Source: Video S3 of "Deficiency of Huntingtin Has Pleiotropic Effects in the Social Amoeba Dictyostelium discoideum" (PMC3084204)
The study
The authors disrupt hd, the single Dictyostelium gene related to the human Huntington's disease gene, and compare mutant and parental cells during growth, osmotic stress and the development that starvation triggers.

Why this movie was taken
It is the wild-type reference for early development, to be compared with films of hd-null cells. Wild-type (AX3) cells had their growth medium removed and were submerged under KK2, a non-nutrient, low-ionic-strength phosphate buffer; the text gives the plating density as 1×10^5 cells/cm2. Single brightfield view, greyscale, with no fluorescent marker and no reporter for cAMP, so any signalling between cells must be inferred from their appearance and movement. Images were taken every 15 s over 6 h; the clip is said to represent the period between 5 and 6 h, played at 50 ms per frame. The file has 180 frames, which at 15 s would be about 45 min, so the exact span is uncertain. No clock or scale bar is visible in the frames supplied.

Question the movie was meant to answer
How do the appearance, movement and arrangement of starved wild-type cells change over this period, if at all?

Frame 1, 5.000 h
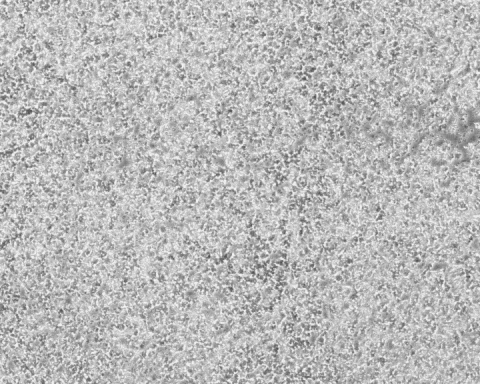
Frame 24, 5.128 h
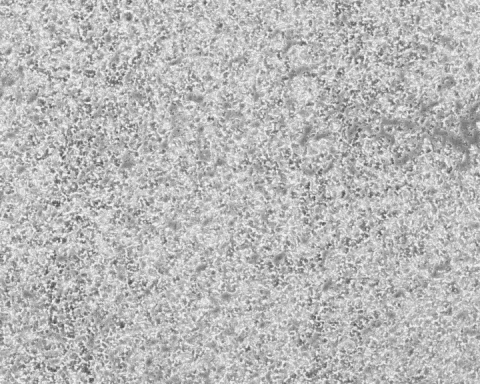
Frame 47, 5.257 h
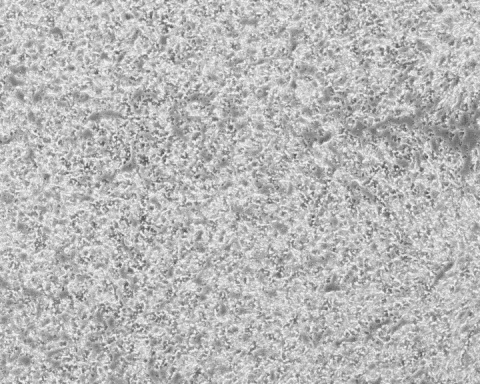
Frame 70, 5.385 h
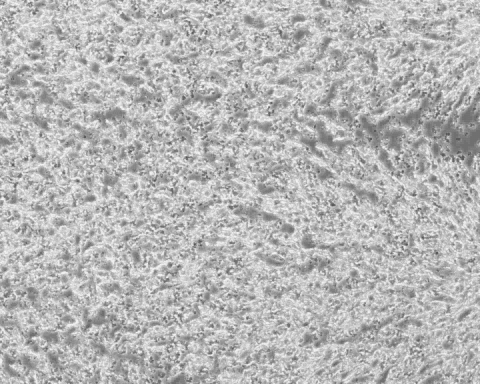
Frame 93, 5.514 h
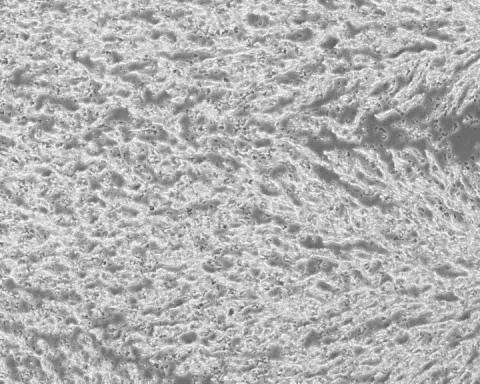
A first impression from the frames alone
One unbroken wavefront serves two diverging cell streams. The early dark bands span nearly the full height of the view as single, roughly straight fronts. They cross the future divide without a clear cusp or collision line. The cells nevertheless later part around the clearing, up one flank and down the other. Two independent centres should give fronts that meet and annihilate or kink at the divide. A single source straight ahead should not split the cells. One guess that fits both is a pair of phase-locked sources, such as counter-rotating spiral arms beyond the edge, whose fronts fuse before entering the view. Another is local steering by density or stream-borne cAMP that overrides wave direction.

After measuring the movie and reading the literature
Cells part where the wave front is kinked
The signalling waves that look like one straight front have a kink exactly where the cells later part, and the cells simply walk back along the wave that reaches them, but whether two sources or one delayed source makes the kink cannot be settled because it lies outside the picture.

What I could not settle comes first. The wave emitters are off screen, there is no cAMP reporter, and my test of two sources against one source with a delayed strip came out even (rms 0.24-0.29 and 0.25-0.30 frame). How the kink arises therefore stays an inference.

Starving Dictyostelium cells relay pulses of cAMP, seen in brightfield as bands of cells changing shape (established knowledge). The first reader saw straight bands crossing the view as single fronts, yet cells parting around a clearing, and asked whether something overrides the wave.

The bands are real, with a period of 13 frames shortening to 11.4. Two movies said to lack waves give no ordered phase. But the key part of the observation fails: near the right edge, 10 of 10 waves (nine cleanly) arrive latest at y=128-152, at the clearing, 3-5 frames after the lower flank. Single frames show two lobes fusing into one front. Left of about x=280 the kink has largely smoothed out, which explains why still frames suggested one unbroken band.

Cells follow these curved fronts. Right of x=350, 42/44, 41/44, 38/44 and 38/44 image boxes head within 20 degrees of the upstream wave normal in successive windows to frame 110, with median errors of 6-10 degrees against 19-24 for a single shared heading. Where the front is tilted they turn to the correct side in 100 of 102 boxes, counted over overlapping windows. Final streams lie along the early normals. The rule repeats in the calcium-rescued mutant, in 142, 142 and 118 of 154 boxes.

Some measurements go against a perfect match. In frames 98-134 only 32/44 right-hand boxes agree, no better than one fixed heading, and most of the worst border the clearing. In the left field fronts are so straight that a fixed heading is almost as good. Late steering at the edge of the void is thus possible.

Both outcomes that the first reader named as refuting are met over most of the stated frames: a cusp, and headings that match the wave (though not literally everywhere). Two close emission points are my preferred cause (0.6), a single source with an off-screen delay the main rival (0.3). A phase drift of 0.085 cycle in 106 frames cannot tell coupled spirals from matched centres or from one source.

The paper reports leftward waves and streaming but not this geometry; Figure S2A shows the same final pattern, labelled with added calcium. Wave sources setting territories, cells climbing each wave and fixed meeting lines are in print. This is ordinary aggregation geometry, counted here in one field.

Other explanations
1. One source farther off, its front held back by a sparse or slow strip and then healing. For: fits as well as two sources; a sparse strip is visible in frame 1. Against: inside the view the front crosses the strip faster than the flanks (24-28 v 14-17 px/frame at y 137-152 v y 272), i.e. it is catching up, so any delay must arise off screen; catching up is equally expected of two meeting fronts, so this does not decide it. Likelihood 0.3.
2. Local steering by density or stream-borne cAMP overrides wave direction. Against, frames 1-110: checks. For, later: 8 of 44 right-hand boxes over 30 deg off in frames 98-134, and headings just below the clearing 10-25 deg steeper than the normal in some windows. As the main cause 0.05; as a late minor contribution about 0.4, not separable from smoothing of the cusp.
3. If there are two sources: independent or coupled (spiral arms)? Up-minus-low phase drifted 0.085 cycle in 106 frames; periods 11.96 and 12.08 frames. Coupled tips, two matched centres and a single source all allow this. Undecided.
4. Artefact. Against: no ordered phase in S4 and S6, three signals agree on the first three waves, small drift. Likelihood <0.02.

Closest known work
NEAREST: PMC2323234 (opened passages): frame subtraction in Dictyostelium lawns; optical-density waves develop spiral cores that become the organising centres of territories. Same: wave sources set the territories. Differs: mutant screen; no cusp-versus-heading measurement in the passages read. What is left as new is only that measurement for one field.

PMC6478855 (opened passages): cells move up the gradient in the rising phase of each wave, toward the centre; period falls from 8 to 2-3 min. Same: movement rule. Differs: no merged fronts in the passages read.

PMC2699541 (opened passages): model; in-phase pacemakers' waves always meet half-way, on Voronoi lines, and counter-rotating spiral pairs form in front of them. Same: fixed collision line. Differs: simulation.

PMC6408547 (opened passages): model of spontaneous centres. PMC5874059 (opened passages): waves vanish on collision with waves from new centres. PMC40047: tried, not available.

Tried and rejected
- My own first claim that the fit favours two sources: a fairer rival (one source plus delayed strip) fits equally, so I lowered it from 0.88 to 0.6.
- Dark-pixel fraction, variance and mean brightness as wave signals fade after about frame 60; frame difference holds to about 130.
- The left field's growing lag on the lower flank (-0.6 cycle) is not read as a further source, since period and speed both fall.
- Lower-left corner: normals turn to -43 to -68 deg and the corner gains 0.38 cycle, consistent with a third territory from below; not pursued.
- Velocimetry crashed after its control; rerun in checks.
- Frame interval uncertain (15 s stated, 20 s if 180 frames fill an hour), so times are in frames.

